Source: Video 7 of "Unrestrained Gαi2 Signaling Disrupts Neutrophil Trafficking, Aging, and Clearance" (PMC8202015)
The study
The authors use mice with a knock-in point mutation (G184S) in the G-protein subunit Gαi2 that stops RGS proteins, which normally shorten Gαi signalling, from binding it. They compare wild-type (WT) and G184S neutrophils in several tissues, at rest and during inflammation.

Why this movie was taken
It is part of the liver inflammation experiments. Irradiated mice reconstituted with WT (left panel) or G184S (right panel) bone marrow received intravenous concanavalin A (ConA, 2.5 mg/kg) to induce liver inflammation. The exposed liver of the anaesthetised mouse was filmed by confocal intravital microscopy, starting about 3 h later. Green: neutrophils, labelled by injected Alexa Fluor 488 anti-Gr-1 antibody. Blue/violet: liver sinusoids, outlined by anti-CD31 antibody. Platelets are not stated to be labelled here. The printed clock runs from 0 to about 40 min in both panels; the file has 200 frames. Scale bar 70 µm.

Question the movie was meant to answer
How do neutrophils of each genotype look and behave in the liver sinusoids after ConA, and do the two differ over time?

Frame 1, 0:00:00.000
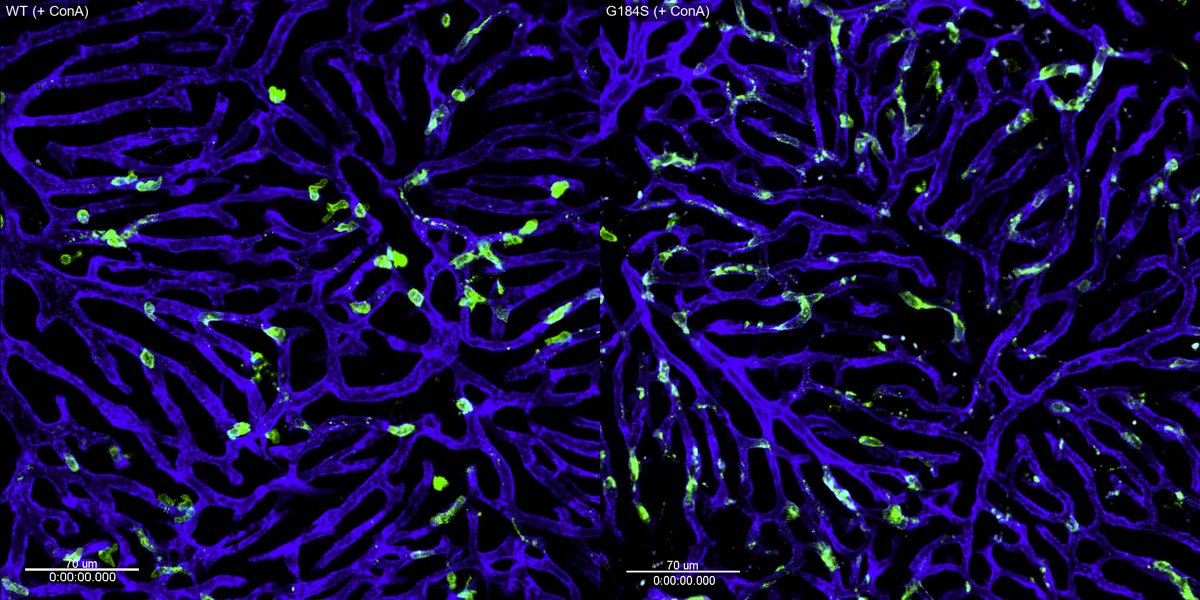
Three hours after ConA, neutrophils are already lodged in the liver sinusoids of both mice. The anti-CD31 signal outlines these narrow capillaries, which carry blood between unlabelled hepatocyte plates, seen as the dark gaps, and converge on larger vessels. In other work, ConA activates T cells and injures the endothelium and hepatocytes, and the resulting cytokines and chemokines make neutrophils stop and crawl in the sinusoids. Chemokine receptors steer them through Gαi2, and RGS proteins normally speed its switching off. In G184S cells RGS proteins cannot bind Gαi2, so its signal should last longer, and the movie asks how that alters neutrophil shape, arrest and movement.

In WT liver, many Gr-1-labelled cells are compact and scattered singly or in small clusters, with some elongated along the vessel. In G184S liver, labelled profiles look more numerous, and many are stretched along sinusoids or bent across junctions, with small Gr-1-positive specks nearby. The specks could be cell fragments, shed membrane or antibody taken up by Kupffer cells, and some larger profiles may not be neutrophils, since some anti-Gr-1 clones also bind Ly6C on monocytes. One frame cannot separate crawling cells from trapped ones, and each genotype is represented by one field.

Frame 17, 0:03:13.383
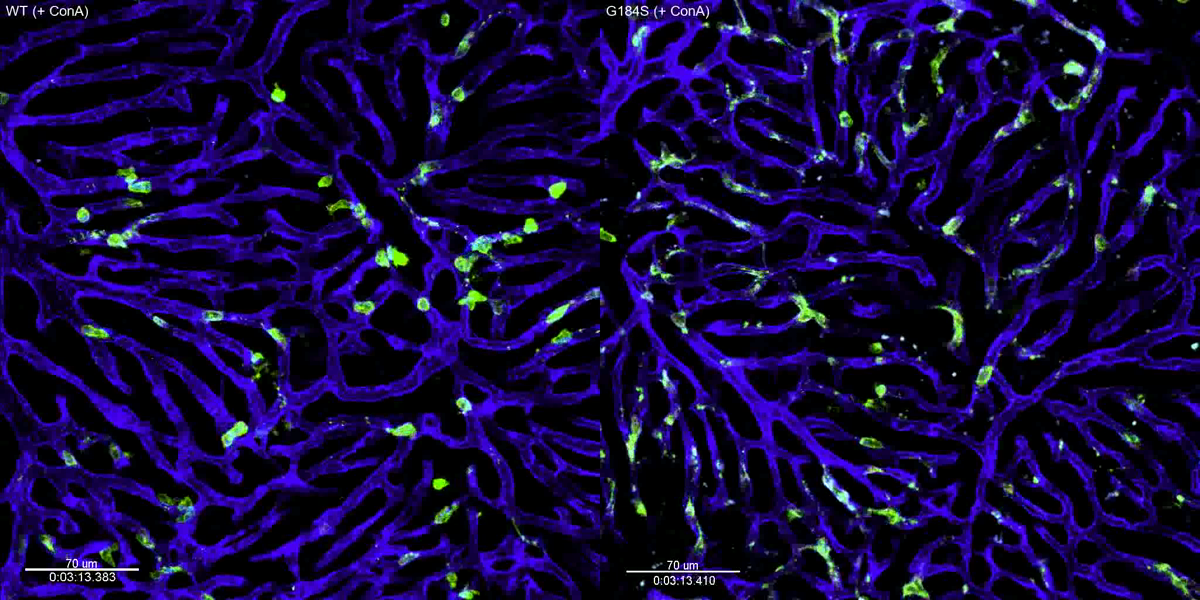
In both livers, some neutrophils are crawling inside the sinusoids while many stay arrested. One WT cell travels about 35 µm along its sinusoid in three minutes, roughly 10 µm/min. That pace fits adhesive crawling rather than being carried by blood. Most compact WT cells hold their place with small shape changes, as expected of firm adhesion or physical lodging.

G184S cells are not simply immobile. One draws its long rear part into a curved body further along a bend, though two cells joining would look similar. A branched profile withdraws a long extension yet remains at its junction with arms in several branches, and another thins into strands, perhaps by stretching, fragmenting or leaving focus. A compact cell also comes into view and moves along a wider vessel. Gαi2 activation frees Gβγ, which drives actin at the front. Prolonged signalling may sustain competing fronts in these cells, but this short interval cannot establish that, and no overall loss of G184S movement is evident yet.

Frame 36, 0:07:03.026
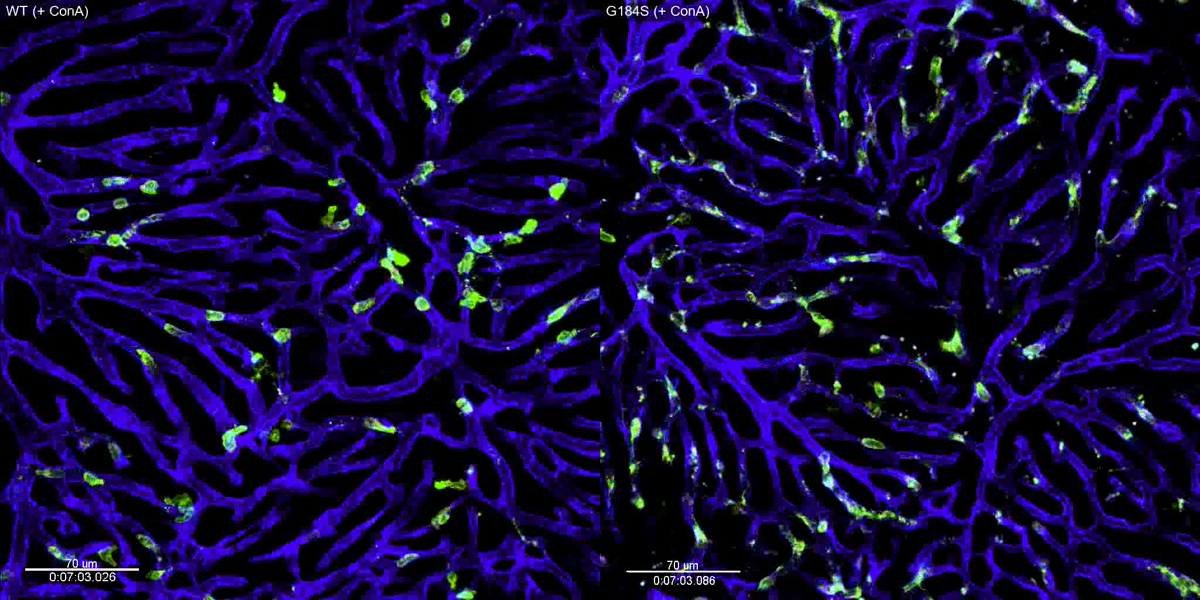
In both livers, crawling and arrest continue side by side. The WT cell that crawled along its sinusoid earlier pauses at the far end for about a minute, then reverses and returns roughly 35 µm the way it came, again at about 10–12 µm/min, while most neighbours stay put and only change shape. Reversal inside one vessel fits active patrolling, since steady blood flow would push a cell only one way, and it suggests adhesion that is released and remade, not permanent trapping.

G184S cells change shape more than they travel. The branched cell shifts most of its body into one branch of the junction but keeps thin arms in others, so its rear is slow to let go. The curved cell gathers into a compact wedge, leaving a faint tail. The profile that had thinned into strands probably reassembles in the adjoining sinusoid, where a body appears, brightens and lengthens as it advances; that weakens the fragmentation reading. Prolonged Gαi2 signalling could delay retraction by sustaining several fronts, though narrow branching vessels would also stretch cells. Neither field shows clear net accumulation.

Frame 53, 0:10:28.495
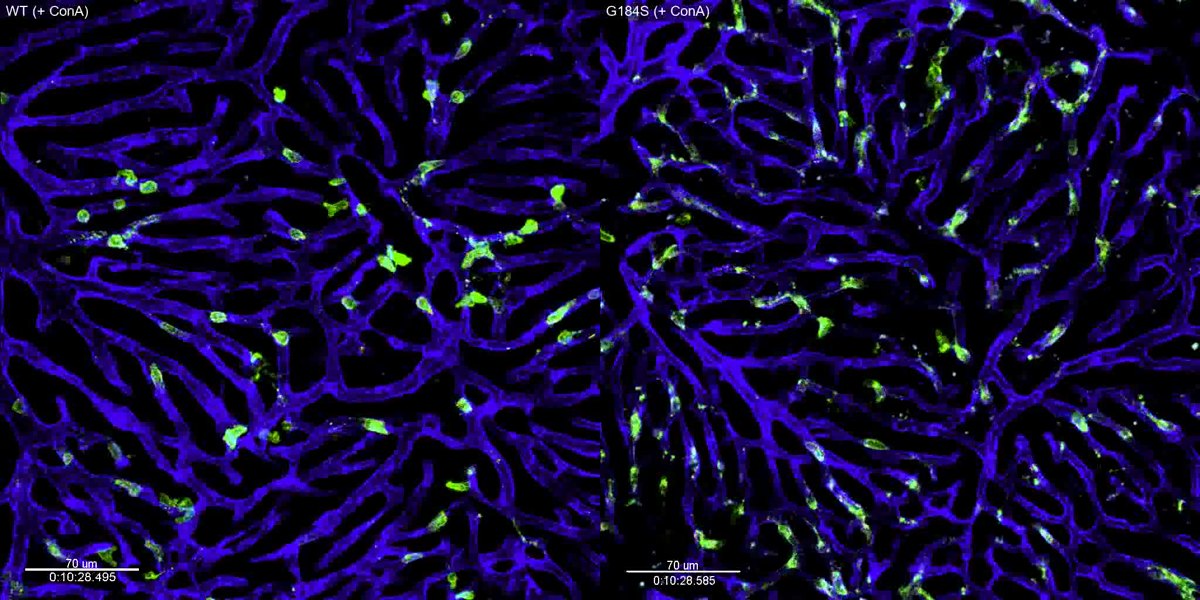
Neutrophils keep crawling inside the sinusoids of both livers, and the G184S cells clearly can travel. One stretched G184S cell moves roughly 35 µm along its sinusoid in about two and a half minutes, then dwindles to a spot near the vessel's end, probably passing out of the imaged plane. That is about as fast as the WT crawlers, so prolonged Gαi2 signalling does not abolish movement in every cell.

The branched G184S profile separates into three bodies in different arms of the junction. It was therefore probably several touching cells, which weakens my earlier reading of one cell with competing fronts and a slow rear, though fragmentation is not excluded. Nearby, a continuous Gr-1-positive train also breaks into discrete bodies, so some apparent elongation reflects neutrophils queued or adhering end to end.

In WT liver, two cells crawl about 20–30 µm along their sinusoids, one pulling away from a small cluster, and the cell that had turned back goes a little further and stops. Two others come into view, arriving by blood or from another depth, while most neighbours remain arrested.

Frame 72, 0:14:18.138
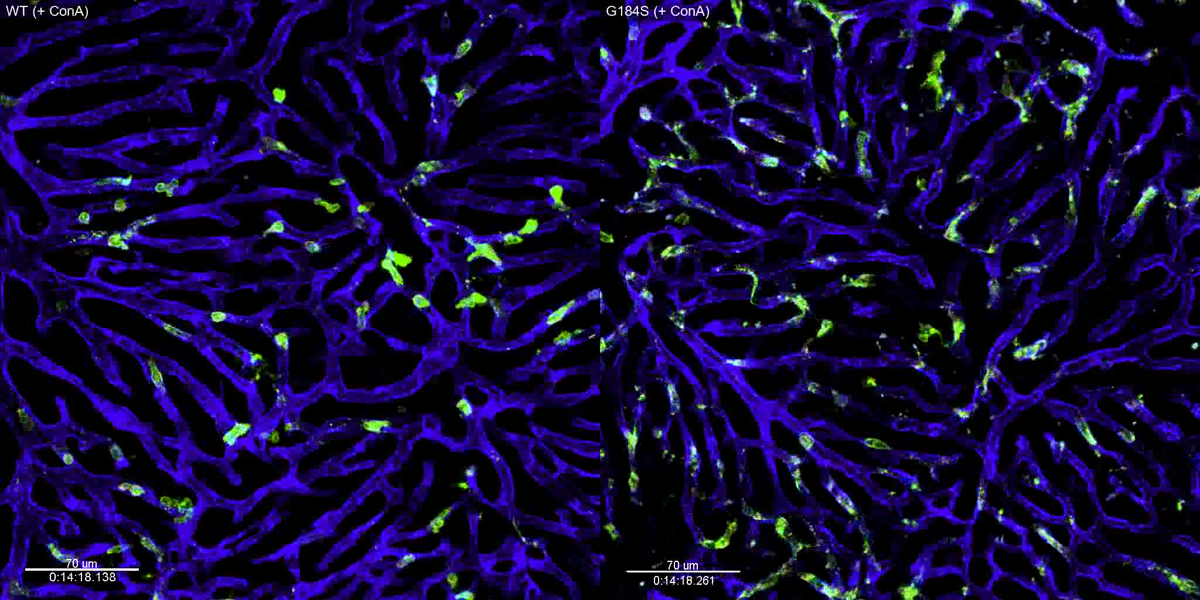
G184S neutrophils are deforming to pass through very narrow channels. In the bent train of cells, one end hooks into a short cross-connection between parallel sinusoids, then draws out over about two minutes into a curved strand roughly 25 µm long and only a few micrometres wide, nearly separate from the body left behind. This probably shows a cell squeezing through the connection, or a rear that is slow to release; a shed membrane strand is also possible. It keeps the slow-retraction idea open without tying it to prolonged Gαi2 signalling.

Another G184S cell comes into view in a wider vessel and turns into a side sinusoid, covering about 15 µm in under two minutes, a crawling pace. A spindle-shaped neighbour nearby stays arrested.

In WT liver, several cells shift about 10–20 µm and one tight cluster extends along its vessel, while most cells hold position. Travel speed still does not clearly separate the genotypes; the more obvious difference remains the stretched G184S shapes.

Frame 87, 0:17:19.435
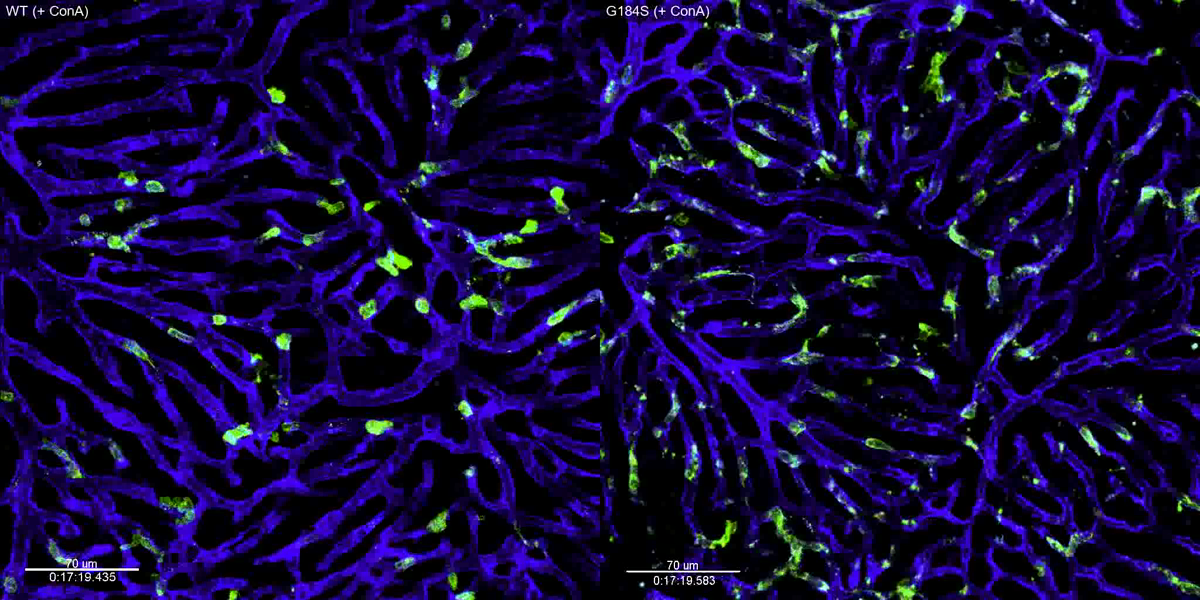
G184S neutrophils begin to accumulate: the Gr-1-labelled area in their field, steady for fourteen minutes, grows by about 15% in these three minutes, while the WT area stays level. Cells may be arriving by blood or crawling up from another depth; the vessel pattern changes little, so lost focus alone is an unlikely cause.

Narrow passages still draw cells out. The curved G184S strand leaves the cross-connection, straightens and lengthens along the adjoining sinusoid, until only a hair-thin tail hooks back toward the crossing. A shed membrane fragment would be unlikely to advance this way, so this is probably one living cell whose rear releases late, with or without prolonged Gαi2 signalling.

Other G184S cells crawl about 30–35 µm at roughly 12 µm/min. One follows its side sinusoid until it meets a cell coming down a link, making a broad branched profile that I read as touching cells.

WT cells also reshape. One draws in its tail and rounds up within about a minute; another in a cluster stretches nearly 20 µm along its sinusoid; a third crawls about 30 µm back along the vessel it had come down. Elongation is therefore not exclusive to G184S.

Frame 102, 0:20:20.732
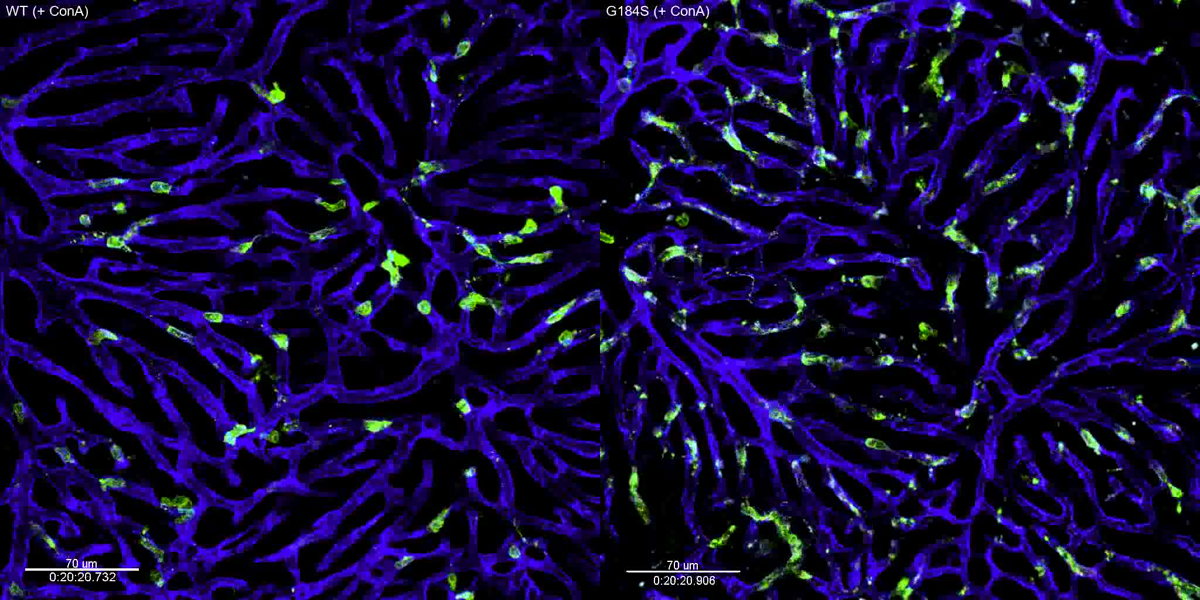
A stretched G184S neutrophil leaves its narrow sinusoid, showing that slow rear release does not hold the cell back for good. Its body moves away from the cross-connection and reaches the wider vessel at the sinusoid's end within about a minute and a half, covering roughly 50 µm. That outpaces the earlier crawlers, so elastic recoil or blood flow may have helped. It then shortens into a compact body and lodges at the vessel entrance. The hair-thin hooked strand stays at the crossing, so I now think it is probably membrane pulled off the rear; in a companion movie of the same study, a G184S neutrophil in ConA-treated liver leaves a bright fragment behind a drawn-out tail. Such remnants could explain some of the Gr-1-positive specks. A neighbouring branched G184S profile gathers into one body along its sinusoid.

In WT liver, one cell leaves its branch, slips past a rounded, arrested neighbour and emerges in the vessel beyond, covering nearly 40 µm in three minutes. Another crawls about 20 µm, and an anchored cell extends a protrusion and withdraws it within about two minutes. Both genotypes can therefore crawl and retract, and one tethered G184S cell cannot establish a Gαi2 effect.

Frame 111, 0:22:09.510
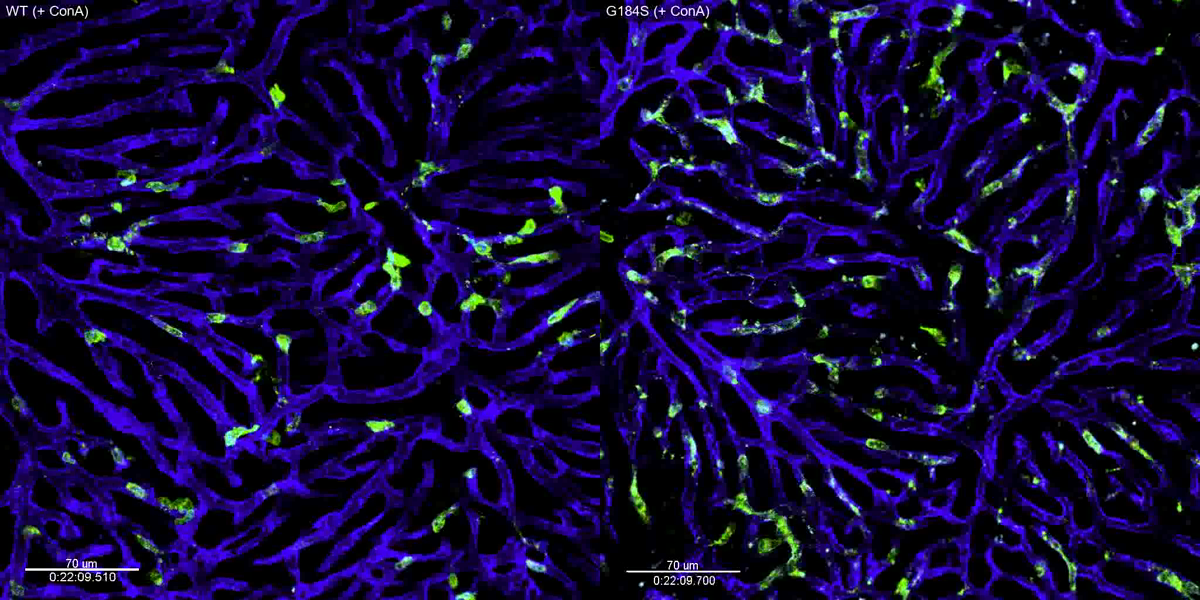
Arrested G184S neutrophils can still switch quickly to migration. One stretched cell travels about 25 µm along its sinusoid in under two minutes, roughly 14 µm/min, until it lies beside a stationary neighbour. It advances in steps over successive frames, so this looks like active crawling, not release into the blood. Another cell leaves its junction for a side sinusoid, lengthening before it regathers about 15 µm on.

Two other G184S cells vanish within about half a minute while labelled bodies gather along a nearby vessel at the field's edge. They may have detached or joined that group, but a small shift in imaging depth could explain both changes. The gathering is local and does not establish recruitment or swarming.

The hooked strand stays at its crossing without following the departed cell, which supports a membrane remnant.

In WT liver, the cell that passed its rounded neighbour crawls on another 25 µm or so, keeping pace with the G184S crawler, while a couple of others shift roughly 10–15 µm and most stay arrested. The fastest single cells are thus alike; what differs in these fields is that more of the G184S cells are on the move, which so few tracks cannot assign to prolonged Gαi2 signalling.

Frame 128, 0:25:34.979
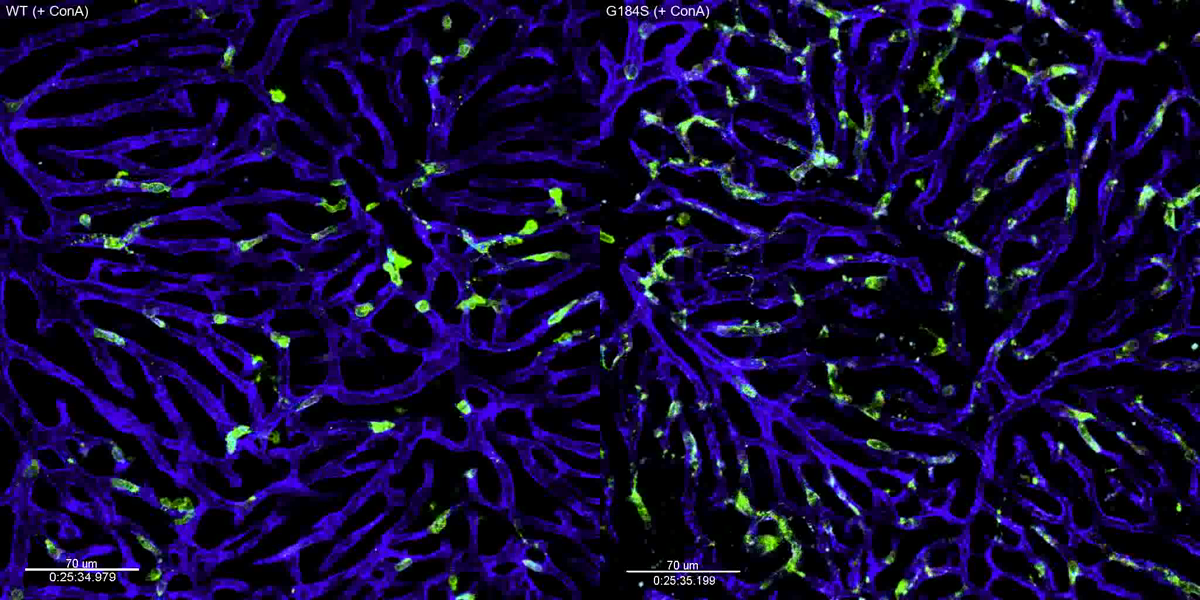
Some G184S neutrophils are gathering at sinusoid junctions. At one, a stretched cell comes down a sinusoid, and bodies from another branch then join it to form a bright star-shaped profile within about two minutes. At a second, near a larger vessel, an elongated body shortens toward a neighbour and they become a branched mass. Given the earlier separation, these are probably touching cells. A shared chemoattractant, cell–cell contact or simple narrowing at the junction could hold them; lasting Gαi2 signalling might add to this, but two sites cannot show it.

Another G184S cell crawls about 40 µm, roughly 13 µm/min, until it nears a stationary Gr-1 spot. A thick one reaches around a bend into the next branch as its other end withdraws, so polarity can redirect. The edge group thins, arguing against sustained swarming there. The hooked remnant stays put and keeps its brightness.

In WT liver, one cell rounds up and a few shift about 10–15 µm; most remain arrested.

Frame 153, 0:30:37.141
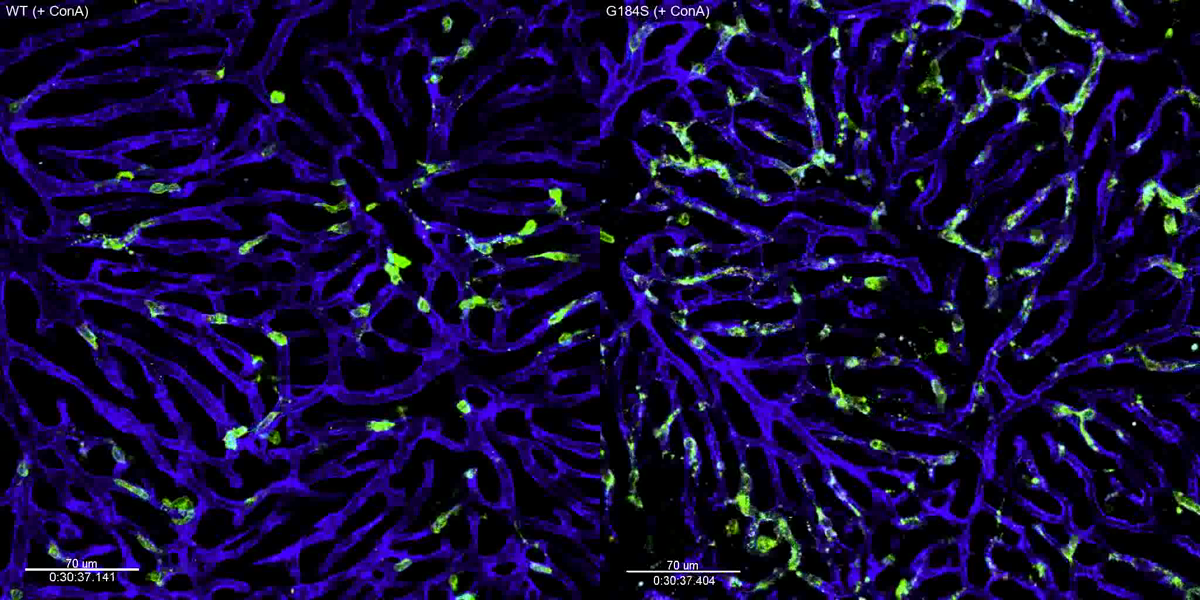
Neutrophils are accumulating in the G184S liver: their labelled area is now about one and a half times that at the start, while the WT area has fallen slightly. Vessel sharpness is steady and a similar slow drift in the WT view brought no gain, so a shift in focal depth is unlikely to explain it alone.

The gatherings are dynamic. The junction mass near the larger vessel splits within about 90 seconds, and from there a cell probably enters the narrow sinusoid the stretched cell had left by, drawing out to about 50 µm. It heads the opposite way, so crawling rather than one-way flow probably sets direction. Its tip reaches the hooked remnant, which is now hard to distinguish.

Elsewhere, gathering grows. An arched cell crawls down its branch until it touches neighbours, making a branched train, while labelled bodies fill the sinusoid leading to the star-shaped profile. Longer trains also form near the field's edge. Shared cues, a partly blocked lumen or prolonged Gαi2 signalling could each contribute. In a wider vessel, another cell crawls about 40 µm, so narrow walls are not needed for repolarisation.

In WT liver, a clustered cell extends as a neighbour crawls about 25 µm toward it; most others remain arrested.

